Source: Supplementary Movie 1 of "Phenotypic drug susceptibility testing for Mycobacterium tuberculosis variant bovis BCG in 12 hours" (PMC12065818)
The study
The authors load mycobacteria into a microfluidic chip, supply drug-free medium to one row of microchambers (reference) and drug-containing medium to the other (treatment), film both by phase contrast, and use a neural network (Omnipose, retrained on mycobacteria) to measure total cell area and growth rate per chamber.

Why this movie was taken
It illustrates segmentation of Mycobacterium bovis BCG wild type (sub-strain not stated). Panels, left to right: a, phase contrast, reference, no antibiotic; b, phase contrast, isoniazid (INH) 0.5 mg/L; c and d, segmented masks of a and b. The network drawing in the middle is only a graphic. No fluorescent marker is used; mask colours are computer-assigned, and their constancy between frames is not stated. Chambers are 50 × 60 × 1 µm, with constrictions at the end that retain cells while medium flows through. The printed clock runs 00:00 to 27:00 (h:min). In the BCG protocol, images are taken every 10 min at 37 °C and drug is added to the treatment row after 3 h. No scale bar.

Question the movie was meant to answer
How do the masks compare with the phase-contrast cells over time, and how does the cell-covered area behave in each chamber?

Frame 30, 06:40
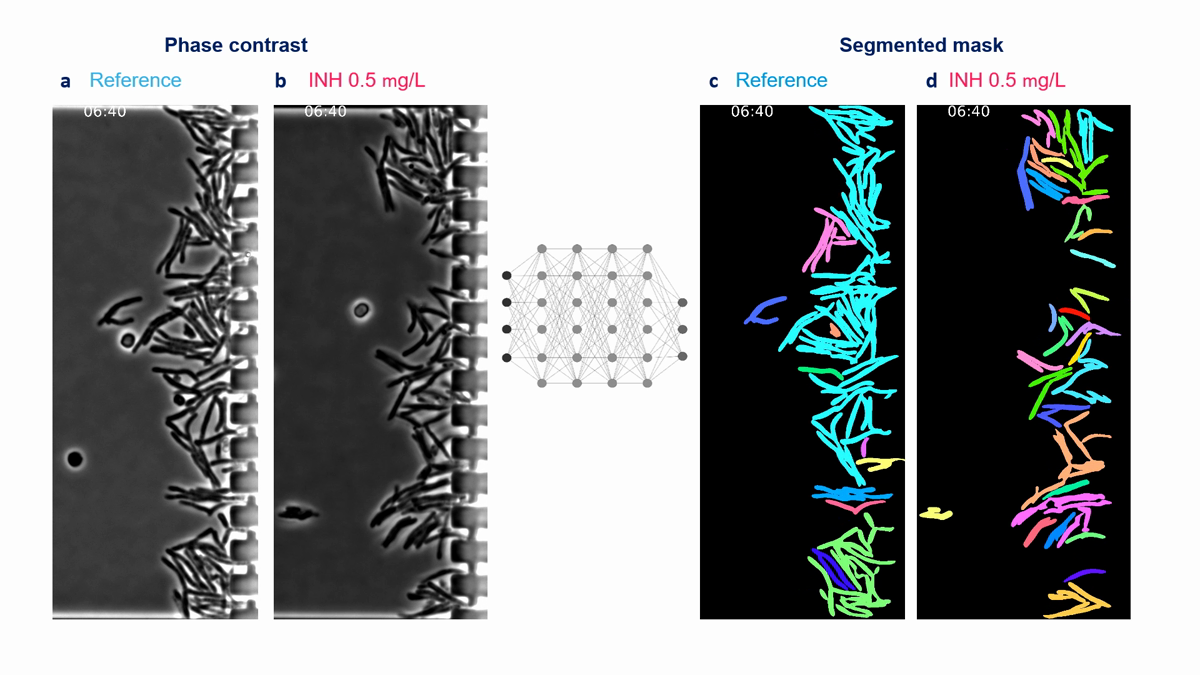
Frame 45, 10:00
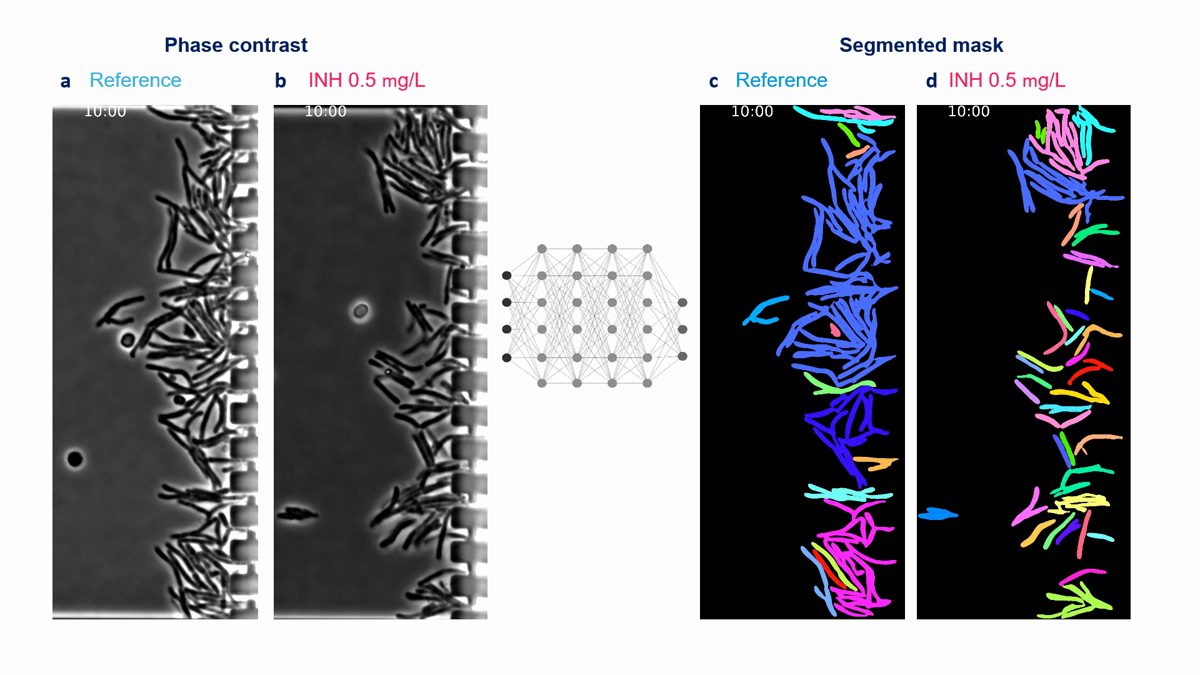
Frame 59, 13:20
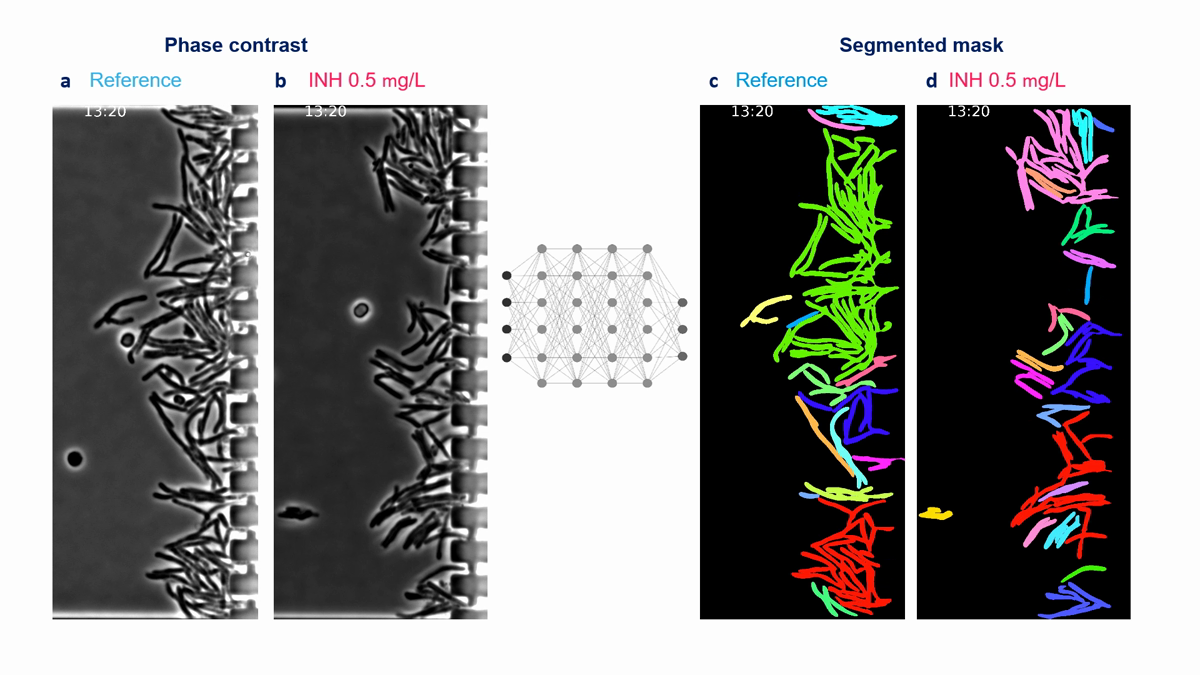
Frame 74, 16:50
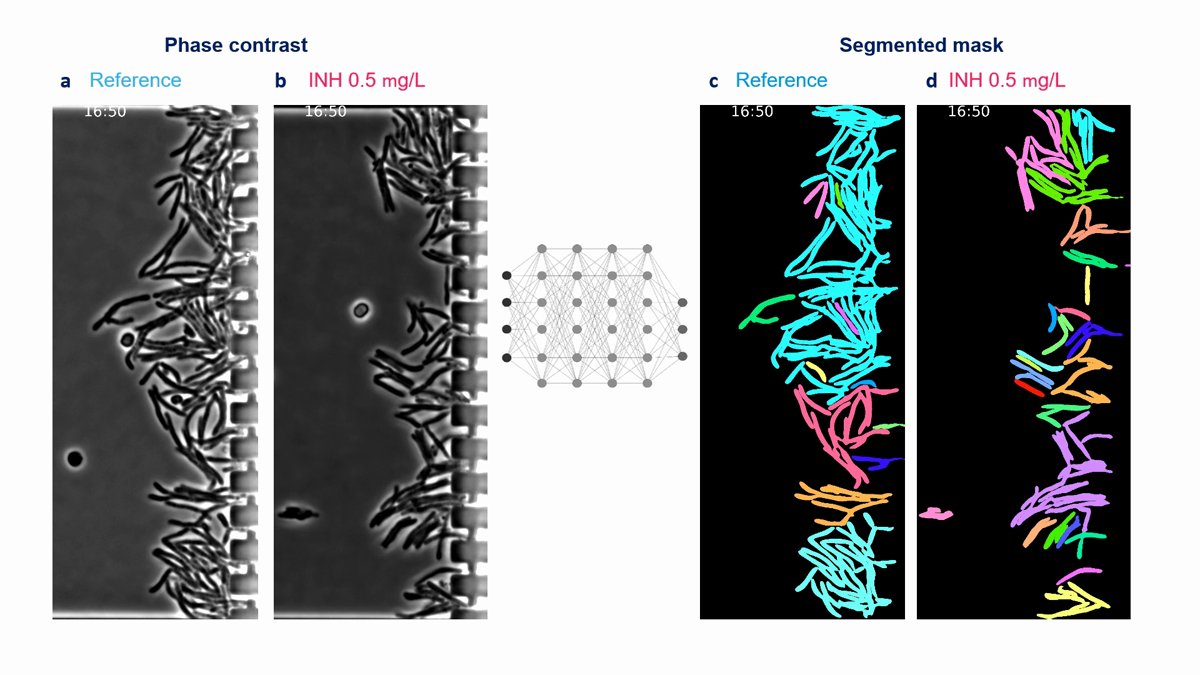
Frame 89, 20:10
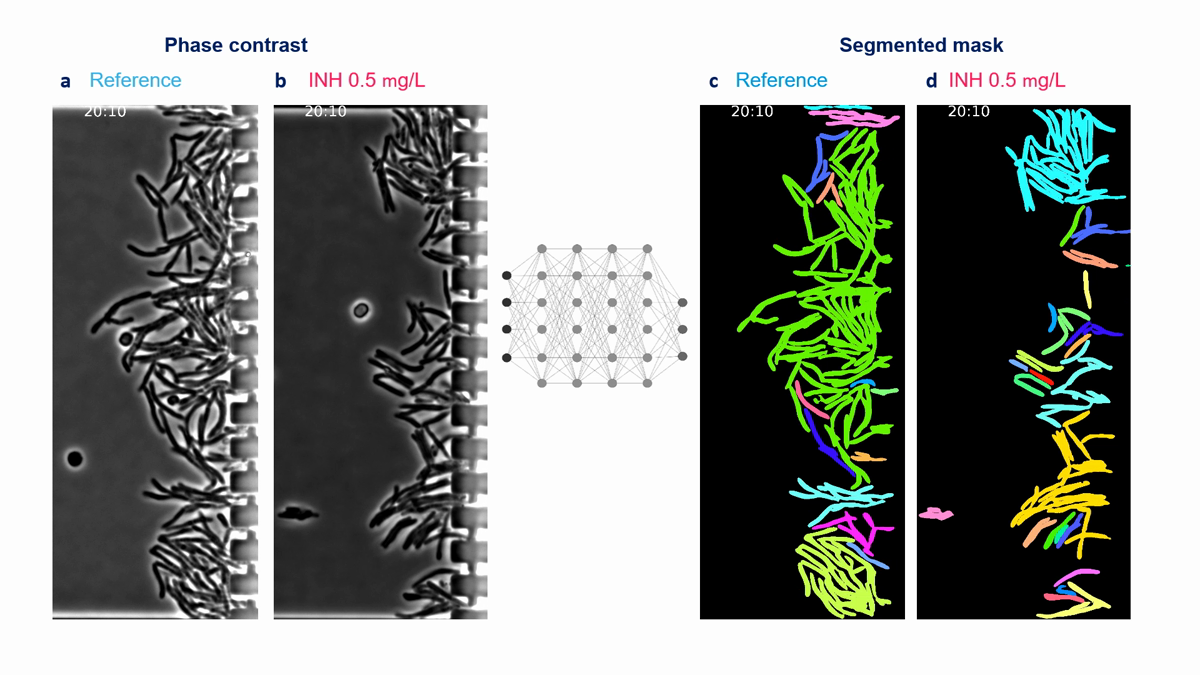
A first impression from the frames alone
The growing pile reorganises by stick-slip: hours of slow strain broken by jumps lasting 10–20 minutes. Seen: abrupt rearrangements at 04:00–04:20, 17:10–17:30, 18:20–18:40, 22:10–22:20 and 26:30–26:40 are separated by long stable poses, while covered area rises smoothly. The isoniazid-row rods make only small pivots until about 09:00 and then hardly move. If the two rows see similar flow, this argues that growth, not flow alone, loads the jumps. Inference: polar elongation stores bending or contact strain in an adhesive pile until a contact slips, with V-snapping as a possible trigger. The jumps would then be a mechanical readout of growth that does not rely on area.

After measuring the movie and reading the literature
Growing bacterial pile shifts in sudden jumps
In one growing pile of BCG bacteria, rods swing into new positions in sudden jumps between pictures (61 in the last 17 hours, against none in a neighbouring chamber where isoniazid had stopped growth), but what triggers each jump is not shown, and a change of medium sets one off in both chambers.

What cannot be tested comes first. There is one BCG chamber per arm, no septum marker and no pressure record, so the cause of individual jumps is open.

What is seen: the BCG pile in the drug-free chamber does not spread smoothly. Within one frame interval rods swing, hinge or collapse into a new arrangement. All 5 named jumps are real, with 5-15% of cell tiles moving against under 1% in the isoniazid chamber.

The description needs narrowing. The '10-20 minutes' is the gap between frames; jumps could take milliseconds. The chamber is not quiet for hours: about 3.7 local jumps occur per hour, randomly timed. The biggest event was missed: at the scheduled medium switch, about half of both piles moved. The paper attributes growth-rate transients after drug addition to a pressure drop on changing media, so an outside push can release a pile.

Growth still seems to matter. Before drug the chambers had 11 and 10 moved clusters. After 10:20 the reference made 61 and the isoniazid chamber none. Pile shape explains part of this: most large jumps come from the loose upper pile, and from 03:10 to 09:40 the firmer lower pile was no jumpier than the isoniazid one. But that lower pile still made 23 later, when about 25 would be expected in the isoniazid chamber at equal rates. Whether jumps fall further than growth itself is not established (chance 0.02 or 0.09, depending on the comparison).

The mechanism is untested. Stored-strain stick-slip finds little support: drift before jumps barely exceeds drift in the same place at other times (p = 0.08), and one pair flips back and forth. Division snapping is a candidate, since M. smegmatis daughters hinge into a V in about 10 ms (PMC4999543), but only 3 of 12 enlarged events show a new hinge. Growth is not sufficient either: an isolated resistant group in Movie 5 grew almost without jumps. Treated M. smegmatis is quieter than its reference in Movie 2, the only other movie with both arms.

The main figures and the supplementary figures opened plot area and growth, not motion. Sudden separation and tension release in Actinobacteria are already in print. What remains is a count of pile jumps in one growing and one arrested chamber: a modest new case. Many chambers, minute-scale imaging, a septum marker and recorded pressure would decide it.

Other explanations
1. Pressure or flow pulses (about 15% for routine jumps; very likely for 03:00-03:10). For: 50%/43% simultaneous movement at the switch, similar spikes in 3 of 4 other movies, and a reversible flip of a loose pair. Against: routine jumps are unsynchronised and 0 of them occur in INH after 10:20. Chamber-specific flow is not excluded.
2. Friction stick-slip with stored strain, the first reader's mechanism (about 10% as main cause). For: bowed rods before some jumps; jumps lean along earlier drift (mean cosine 0.21 ± 0.08). Against: location-matched loading is not significant, timing is random, a flip reverses, no stress measured.
3. Pile geometry alone (about 15%). For: 22 of 29 large jumps in the upper pile; lower reference matches INH at 03:10-09:40; the INH pile was reset by the switch. Against: lower reference 23 clusters against INH 0 after 10:20.
4. V-snapping as the trigger of most jumps (about 15%, overlapping with the best explanation). For: a known behaviour of mycobacteria; 3 of 12 events look like it. Against: 9 of 12 do not show it.
5. Artefact (under 2% for existence). Dropped frames do inflate size: 20-min gaps average 0.043 moved, 10-min gaps 0.027; the chamber contrast survives in 10-min intervals only.

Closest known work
PMC4999543 (opened by passages): nearest. M. smegmatis and C. glutamicum daughters snap in about 10 ms into a hinged V, M. smegmatis sometimes separates 'straight', and in Streptomyces sporulation neighbouring sites snap in 'chain reactions', possibly from built-up tension. Same: sudden separation and tension release in Actinobacteria. Differs: single divisions, not a packed BCG pile followed for 27 h with INH. What is left as new: the count of pile rearrangements in one reference and one INH chamber.
PMC5856753 (not opened; abstract): polar adhesion builds tension and drives daughter rearrangement in E. coli and P. aeruginosa microcolonies.
PMC7999052 and PMC10956355 (not opened; abstracts): nanometre motion as a drug-susceptibility readout; different scale.
PMC12065818 (source, read by passages and figures): growth arrest and medium-change transients, no jumps.

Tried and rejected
Dense optical flow gave no output and was replaced by block matching with a 6 px search, so larger moves are capped. Raw pre-jump drift (1.07 against 0.11 px) looked like loading, but location matching removed most of it. Burstiness: timing no more clustered than random. V-snapping as the general trigger: dropped after counting 3 of 12. Early INH decline (03:10-09:40) as a drug effect: largely matched by the lower reference pile. Excess drop beyond growth: not robust. Earlier count of 59 reference clusters after 10:20 omitted those spanning 16:40; the full count is 61. Detection areas in Movies 3-5 are rough thresholds, and clock times of their spikes are inferred.

